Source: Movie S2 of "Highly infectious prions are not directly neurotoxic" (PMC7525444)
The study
The authors apply brain homogenates from prion-infected (RML strain) or uninfected mice, or purified RML prions, to primary mouse neurons and test for toxicity by live imaging of neurites and by end-point staining.

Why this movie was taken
It is the vehicle control for a matching movie of neurons given RML-infected brain homogenate. The culture is a mixed cortico-hippocampal culture from embryonic day 17 FVB mice, 10 days in vitro, plated at 15,000 cells per well in a 96-well plate. Non-infectious wild-type (Prnp+/+) mouse brain homogenate, diluted to a brain concentration of 10^-4, was added after 20 hours of baseline recording. Single panel, phase contrast (20x objective, IncuCyte S3 inside the incubator), no fluorescent marker. Images were taken every 4 h from the same coordinates; the printed clock runs from 0d 0h to 3d 20h (92 h). The printed scale bar spans 100 µm.

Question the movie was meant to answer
Do the neurites and neuronal cell bodies change after uninfected brain homogenate is added, compared with the baseline period, and if so how and when?

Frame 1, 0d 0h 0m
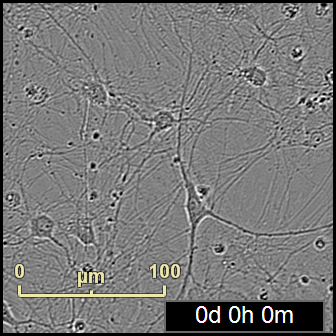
This is a young network of mouse cortical and hippocampal neurons that have rebuilt axons and dendrites over 10 days in culture. Each cell body supplies its neurites with protein, membrane and organelles by microtubule-based transport, so a smooth, continuous neurite implies intact cytoskeleton and membrane, while beading, thinning or retraction would be early signs of failure. In cultured hippocampal neurons, infected brain homogenate makes dendritic spines retract only if the neurons express PrP, while normal homogenate leaves spines unchanged (PMC4881977); these FVB neurons should express it. The homogenate, due after 20 hours, brings normal PrP and general brain material but no prions, so it tests whether brain extract alone harms neurites.

At the start of baseline the network looks established and largely healthy. One neuron has a slender, phase-dark soma with a discernible nucleus and sends out thick, tapering processes, probably dendrites, that run unbroken for tens of micrometres and branch. Other somata sit in a dense mesh of finer neurites, many probably axons, some running in parallel over flat areas that may be glia. Small, compact round bodies and granular clusters are probably cells or fragments that died after plating, so some death predates any treatment. Without markers, neither axon identity nor synapses can be confirmed.

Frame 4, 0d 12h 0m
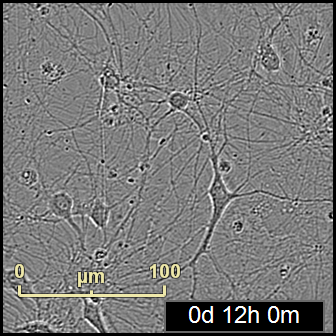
The network is still remodelling before any homogenate arrives, without losing its neurites, so some movement and reshaping is this culture's normal baseline. The neuron with thick processes broadens from a slender soma to an angular, polygonal one by 8 h. Its downward process stays continuous and branched and is thicker near the soma by 12 h, while the side process swings to a new angle and looks thinner but does not break. Cytoskeletal forces and changing adhesion to underlying glia probably cause this, though focus can also alter apparent calibre.

The smooth, finely striated areas beside this neuron change by 4 h and later show a more irregular mesh of fine neurites. This fits motile glia reshaping under the network, and the striations may be their actin bundles. Most somata persist, although one upper soma now looks more compact and granular, possibly early stress. Cells newly visible at the lower edge came in with field drift.

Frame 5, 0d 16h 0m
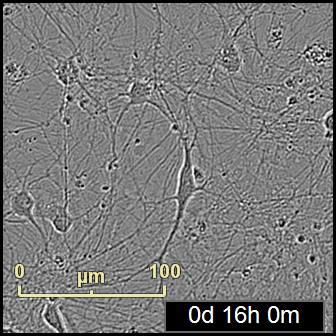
The neurons keep reshaping before treatment, and this interval changes which neurites can be traced without clear growth or loss. The neuron with thick processes has become longer and narrower, and a thin branched process, about 20 µm long, now leaves the side of its soma that was bare at 12 h. A similar thin strand met the same corner of the soma at 8 h, so a neurite that moves in and out of contact or focus is likelier than a new one grown by actin-driven protrusion. The downward process is slimmer but unbroken. The opposite side process is now distinct only near the soma and hard to follow through a grainier mesh, so it may have thinned or partly retracted. This weakens the earlier impression that it was stable.

The central upper neuron loses its clear, round soma outline, leaving a flatter, granular patch, yet its arching processes remain continuous. Flattening, early injury or a focus shift could explain this. Because no homogenate has been added yet, these changes belong to baseline variability.

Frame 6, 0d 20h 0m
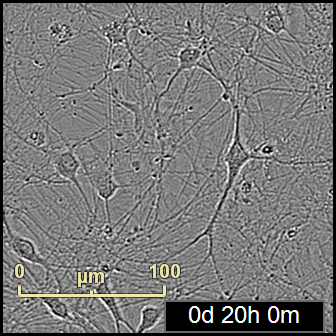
The neurons reach the end of baseline with their main neurites intact, and some of the apparent damage at 16 h has reversed. The neuron with thick processes returns from a narrow to an angular, broad soma. Its side process is again distinct and runs unbroken for more than 50 µm, so the partial retraction suggested at 16 h is unlikely; focus or overlying neurites probably hid it. The thin process on the opposite side is no longer distinct, so it was either short-lived or only briefly in focus. The downward process still forks and stays smooth.

The central upper neuron regains a clear, rounded soma with thick, continuous processes, which argues against early injury. Reversible shape change or focus explains this better.

The whole network is displaced together by about 40 µm, which brings other somata into view, so this is not migration. The homogenate is due about now, so this frame serves best as the reference for what follows.

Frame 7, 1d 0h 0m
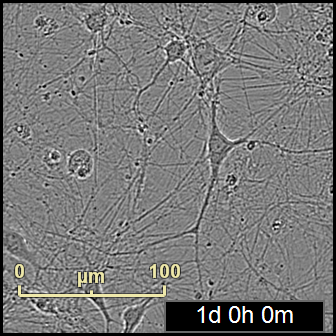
The main neurons come through what is probably their first 4 hours with uninfected homogenate with neurites intact, but the left side of the network loses cells. The neuron with thick processes stays angular. Its side process runs unbroken, and its downward process still forks, with the side branch now traceable further and at a flatter angle, so tension or adhesion along it has probably changed. The arching processes of the central upper neuron also persist, and a broad, pale cell body, possibly a migrating glial cell, now lies beside it.

On the left, two neurons that had held their places through all 20 hours of baseline lose their outlines and processes. A small granular body lies exactly where one soma stood, so that neuron probably died in place. A larger round body, about 17 µm across, lies about 14 µm from the other's position; it could be that neuron rounding up after its neurites detached, or a phagocyte holding debris. Fluid handling, a transient effect of brain material or ongoing culture loss could each explain this; prions cannot, because none were added. The loss is local, with no general beading or fragmentation.

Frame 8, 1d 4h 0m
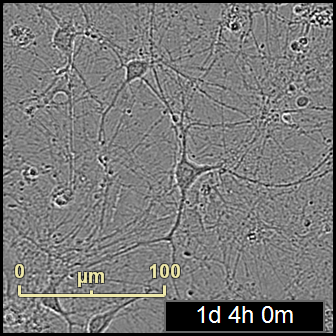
The main neurons keep their branches through roughly 8 hours with uninfected homogenate, while cells beneath and beside them rearrange. The broad, pale cell beside the central upper neuron is no longer distinct. Fine, continuous neurites cross its place, which fits a motile glial cell that left or flattened, as does the thinning of the fan of striations nearby, though focus could contribute to both.

The neuron with thick processes stays angular, but its soma has moved about 14 µm along the plate toward the fork of its downward process, which itself has hardly moved, and its side process bows instead of running nearly straight. Both stay smooth, so a change in tension or adhesion that pulls or releases the cell body is more likely than degeneration. The upper left soma, which looked granular late in baseline, now has a smooth outline, which argues against lasting stress there.

The central upper neuron's left process is an exception: it now appears interrupted near a granular clump, so a local break or retraction is possible. The rounded bodies on the left persist, the larger shrinking from about 17 to 12 µm, without spreading injury. Clumps at the upper right edge mostly entered with field drift.

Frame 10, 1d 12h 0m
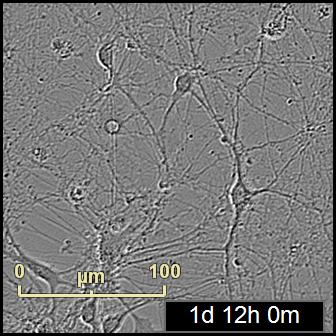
Sixteen hours after uninfected homogenate, the neurons keep their neurites but gather them into tighter bundles. At the lower left, neurites and grainy mesh collect into a dense granular cluster beside a smooth clearing crossed by straight, taut fibres. The clearing widens from about 35 to 60 µm between 1d 8h and 1d 12h while the field hardly drifts, so the mesh really draws back, and the two somata below the cluster come closer together. Glia contracting or losing their grip probably drag the mesh, and neurites that touch can then zipper side by side; in cultured mouse olfactory axons, adhesion drives zippering and tension opposes it (PMC5478281).

The neuron with thick processes changes with it. Its side branch below the fork becomes kinked and joins parallel neurites leading to the cluster. Its soma narrows and, with the fork, now spans about 40 µm instead of 45, the process between slightly wavy but unbroken, as if slack.

The central upper neuron's left process now runs continuously to a crossing neurite, so the earlier suspected break was probably overlap or focus. General fragmentation is still absent.

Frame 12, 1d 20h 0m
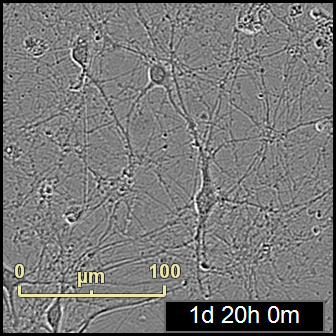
The network loosens the tight bundling seen 16 hours after homogenate while its main neurites survive to about 24 hours. The dense cluster at lower left spreads by 1d 16h into finer neurites, then gives way to curved, nearly parallel strands. Mesh occupies the part of the clearing still in view. Renewed glial spreading or rising neurite tension that pulls strands apart could explain this, so the earlier gathering was at least partly reversible.

The neuron with thick processes broadens, and its kinked side branch straightens into an oblique, unbroken strand. Its soma and fork go on approaching each other, from about 40 to 28 µm apart, so cell body and branch point are still being drawn together. By 1d 20h its soma and side process look grainier and the side process more irregular. The base of that process now lies across a debris clump that has kept its place on the plate since the start, so overlap probably explains part of this, though early local beading needs following. A second strand now runs beside its downward process to a small round body and bends away, possibly a neighbouring neurite joining it.

The central upper neuron keeps a clear, round soma and arching processes. A smooth round body on the left is gone, probably a detached dead cell; the straight line it lay on is a fixed mark, probably in the plate, and not a neurite. General fragmentation remains absent.

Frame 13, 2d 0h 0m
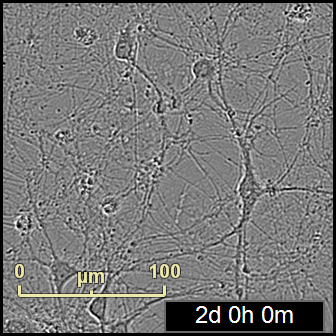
The neurons keep their main neurites to about 28 hours after uninfected homogenate, and the irregularity that needed following has resolved. The side process of the neuron with thick processes is again smooth, thick and unbroken to the edge of view, apart from where it crosses the stationary debris clump, which argues against progressive beading. Its soma stays grainy. The fork below holds at about 28 µm from the soma, so their approach has paused, while its side branch leaves as a thicker, straighter strand, which could reflect neurites zippering together or shifted tension.

The larger change is between the two upper neurons. The central one's left process no longer arches down in a long curve; it runs short and straight to a granular node where its neighbour's process also arrives, about 30 µm nearer their somata than before. A single strand continues below. Zippering would explain this, although partial retraction onto debris is possible. The central soma's outline is less clear, as happened reversibly during baseline. Generalized neurite fragmentation remains absent.

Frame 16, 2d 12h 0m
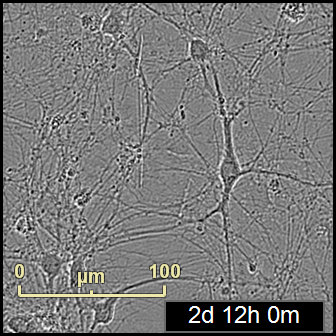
The neurons keep remodelling without generalized fragmentation to about 40 hours after uninfected homogenate, and the neuron with thick processes moves as a unit. By 2d 8h its soma and fork have shifted together about 15 µm away from the side process, which now rises clear of the debris clump it had crossed. The clump itself stays where it was, and so does the small round body beside the downward process; the widening gap, from about 2 to 15 µm, is mostly the process swinging away from it. Pull from the stretched strands on the left, which form taut arcs beside a new clearing, or weakened grip on the other side probably moves the cell. Its soma has lost much of its graininess and has a clearer outline and interior, so overlap or focus explains that graininess better than injury. Its side and downward processes remain unbroken.

The granular node between the upper neurons disperses by 2d 4h, so that convergence was temporary. The left neuron keeps a long process, but the central one's left process looks beaded at 2d 8h and is thin by 2d 12h, so local retraction is possible.

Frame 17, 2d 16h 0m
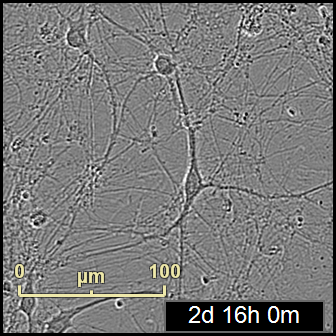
The neurons keep their main neurites intact at about 44 hours after uninfected homogenate, and the local retraction suspected at 2d 12h is not supported. The central upper neuron again has a clear, round soma, and its left process arches continuously down to run close beside its neighbour's process. Regrowth over roughly 40 µm in 4 h is possible, but a return to focus or reattachment is likelier.

The neuron with thick processes narrows its soma, and its kinked side branch straightens into a direct oblique continuation of the cell. The downward process is now the slimmer branch, yet it remains traceable, so tension has probably shifted between the two arms. The side process looks slightly grainier but stays unbroken.

The arcs beside the clearing become straighter, and the granular cluster on the left thins out. Several compact, refractile bodies are newly distinct, probably loose dead cells or debris, without neurite fragmentation around them.

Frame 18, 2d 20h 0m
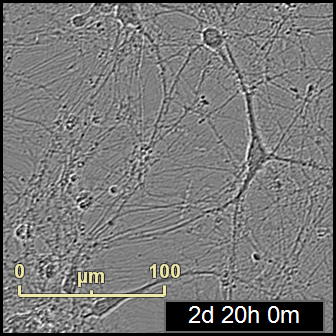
The neurons keep their main neurites at about 48 hours after uninfected homogenate, and the change is again a shift in tension. Most of the network moves together, which is drift. Beyond that, the neuron with thick processes sits roughly 10 µm further from its neighbours, toward its side process. The chain of processes linking it to the central upper neuron bows and tilts with it, and a strand crossing to the left runs straighter. The central upper neuron's left process follows a more angular path but still joins its neighbour's. This fits an attached network being pulled, probably by cytoskeletal contraction or changing grip on glia, rather than degeneration.

The oblique branch remains the stouter arm and continues unbroken into long, gently curved bundles. The slim downward process looks grainier but traceable. At lower left, one soma is no longer distinct amid granular material; local loss, overlap or focus could explain this. General fragmentation remains absent.

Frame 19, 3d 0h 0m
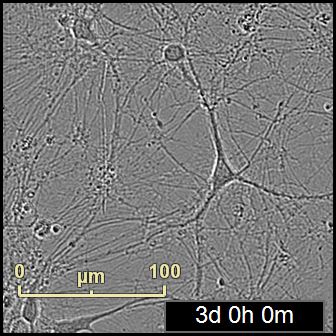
The neurons keep their main neurites at about 52 hours after uninfected homogenate, while tension and contacts go on changing. Most of the roughly 28 µm shift is shared by the whole network, so it is drift. Beyond that, the neuron with thick processes broadens again from a narrow soma to a triangular outline. Its side process sags slightly but stays unbroken; small irregularities along its newly visible outer stretch could be varicosities or crossing neurites. The downward process looks less grainy and more continuous, which argues against progressive beading there.

The stouter oblique branch now splays into several strands, probably neurites unzippering as adhesion or tension changes. The central upper neuron keeps a clear, round soma, but its left process is fainter and harder to trace.

At lower left, a clear soma reappears near where one was lost from view at 2d 20h, so overlap or focus now seems likelier than death. Nearby, a small round body sits beside a larger granular one, possibly debris meeting a phagocyte.

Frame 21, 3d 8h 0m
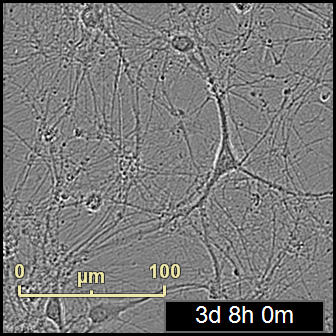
The neurons draw part of the network back together and keep their main neurites at about 60 hours after uninfected homogenate, reversing part of the splaying seen at 52 hours. At 3d 4h the neuron with thick processes moves about 9 µm toward the granular cluster on its left; at 3d 8h the cluster moves about 7 µm and nearby granular bodies 15–20 µm toward the neuron, so neuron and cluster end roughly 14 µm closer. The lower left soma does not come nearer, so the pull is local. The strands of the oblique branch gather into a straighter, tighter bundle. Neurite contraction or glial traction probably moves the parts, and adhesion can zipper strands where the shorter distance eases tension.

That neuron keeps its triangular soma and continuous side process. Its downward process swings from vertical to a curved slant, ending near a granular node where the lower neuron's long process also arrives; contact is possible but unproven. The oblique branch looks grainier near its base, without a break.

The central upper soma flattens to an oval, as in earlier reversible changes. The small round body beside the larger granular one is no longer separate by 3d 4h, consistent with engulfment or detachment. Generalized fragmentation remains absent.

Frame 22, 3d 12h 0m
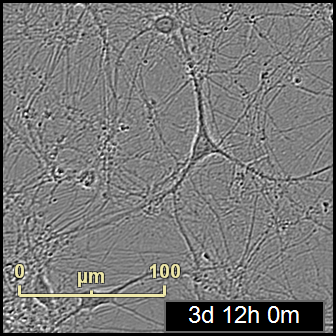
The neurons keep their main neurites at about 64 hours after uninfected homogenate, and local tension and contacts keep changing. Most of the roughly 18 µm shift is drift, which also carries the upper left soma out of view. The neuron with thick processes holds its triangular soma and stout oblique branch. Its downward process straightens from a curve and looks smoother, so it is probably under more tension, while some of the fine parallel strands beside it merge or fade and another becomes a clearer, continuous line. Adhesion could zipper strands where tension is lower, though focus could hide fine ones.

The central upper soma is rounder again, and its left process shows as a clearer continuous arch, so its earlier faintness was probably focus or overlap rather than lasting retraction.

The granular cluster left of the main neuron loosens into a column. The side process sags toward the debris clump that stays fixed below it, from about 15 to 9 µm away, and looks grainier there but remains traceable, so overlap is likelier than beading. The lower left somata are less distinct, but a long process remains, and generalized fragmentation is absent.

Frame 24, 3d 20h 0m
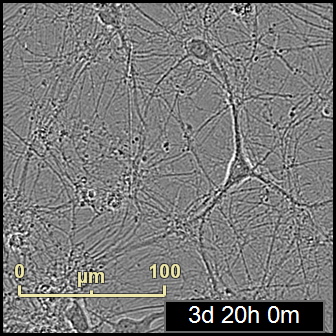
The neurons end the recording, about 72 hours after uninfected homogenate, with their main neurites intact and still shifting tension. Most of the roughly 28 µm shift is drift. The neuron with thick processes stays triangular, although its soma now holds a few refractile specks, possibly vesicles or overlying debris. Its side process bends more sharply where a clearer strand now leads away, suggesting a sideways pull there. Its oblique branch separates into two strands near a granular node, probably by unzippering, while the downward process remains traceable.

The central upper neuron becomes more angular as its left process straightens and thickens, opposite to retraction. Two lower-left somata regain clear outlines, so their faintness at 64 hours was probably focus or overlap.

Apart from the cell loss on the left near 1d 0h, this field shows reversible remodelling like baseline and no progressive beading or general fragmentation. Synaptic or spine damage cannot be assessed here.

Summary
Each neuron supports its neurites by transport along microtubules, while cytoskeletal tension, neurite-neurite adhesion and grip on underlying cells, probably glia, set their paths. Before treatment (0d 0h to 0d 20h), somata changed shape and neurites shifted, but main processes persisted. At 1d 0h, two somata on the left that had held their places throughout baseline were gone; a small granular body lay exactly where one had stood and a larger rounded body near the other, a likely local cell death. Neurites gathered into tight bundles by 1d 12h and loosened again by 1d 20h. Over the same period the thick-process neuron's soma and the fork below it were drawn together, and by 2d 8h the whole cell had shifted about 15 µm. From 2d 0h to 2d 12h a junction between the two upper neurons formed and dispersed, and some of the central neuron's left process looked beaded, then reappeared as a continuous arch by 2d 16h. Strands bundled and splayed again from 3d 0h to 3d 20h. The neuron with thick processes kept its soma and main processes throughout, and the central upper neuron kept its own despite intervals when they were hard to trace. Whole-network shifts were mostly field drift, as shown by marks and debris fixed to the plate; the cell movements above are what remains.

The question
The neurites and neuronal cell bodies show no sustained degeneration during about 72 hours after uninfected homogenate. They keep reshaping, as they did during baseline (0d 0h to 0d 20h), and suspected beading or retraction resolves when followed. The frames at 1d 0h, 2d 0h, 2d 20h and 3d 20h show the same main neuron with continuous processes. In the matching field given RML-infected homogenate, neurites fade and somata break up by 1d 4h, and small dark granules rise about fourfold by the last two days; here they rise by only about a third. The exception is the loss of two left somata by 1d 0h, close to the addition time. A field given uninfected Prnp0/0 homogenate keeps its somata over those hours, but one field cannot exclude an effect of handling or homogenate here. The movie answers partly: clearly against general neurite fragmentation in this field, but it is one drifting field without markers, untreated comparison, replicates or synaptic readout. Spine loss could pass unseen, since it can occur while dendritic microtubules remain intact, although normal homogenate caused none in another culture (PMC4881977).

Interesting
First, the thick-process neuron's soma and fork lie about 60 µm apart at 1d 0h, about 28 µm at 1d 20h to 2d 12h and about 44 µm at the end. Up to 1d 20h the soma moves about 22 µm along the plate and the fork about 11 µm toward it. The change is fairly secure; after 2d 16h the fork is harder to identify. The soma may be pulled while the branch point slides as neurites zipper. Sparse membrane labelling and laser cutting of one arm would test this.

Second, bundles tighten and loosen reversibly over 8–12 hours. In olfactory axons adhesion drives zippering and tension opposes it; cytochalasin lowers tension and promotes bundling, while blebbistatin mainly stabilises the network (PMC5478281). Whether that or glial traction acts here is a guess. Labelling glia and neurons separately, with glia depletion or brief actin disruption, would separate these causes.

Third, rounded granular bodies persist on the left for a day or more after the soma loss, while surrounding neurites survive. Slow clearance is possible, and astrocytes in other cultures can engulf whole dead cells (PMC3312890), but identity is uncertain here. Glial labelling, a death dye and a medium-change-only control would distinguish corpses from phagocytes and show whether handling caused the loss.

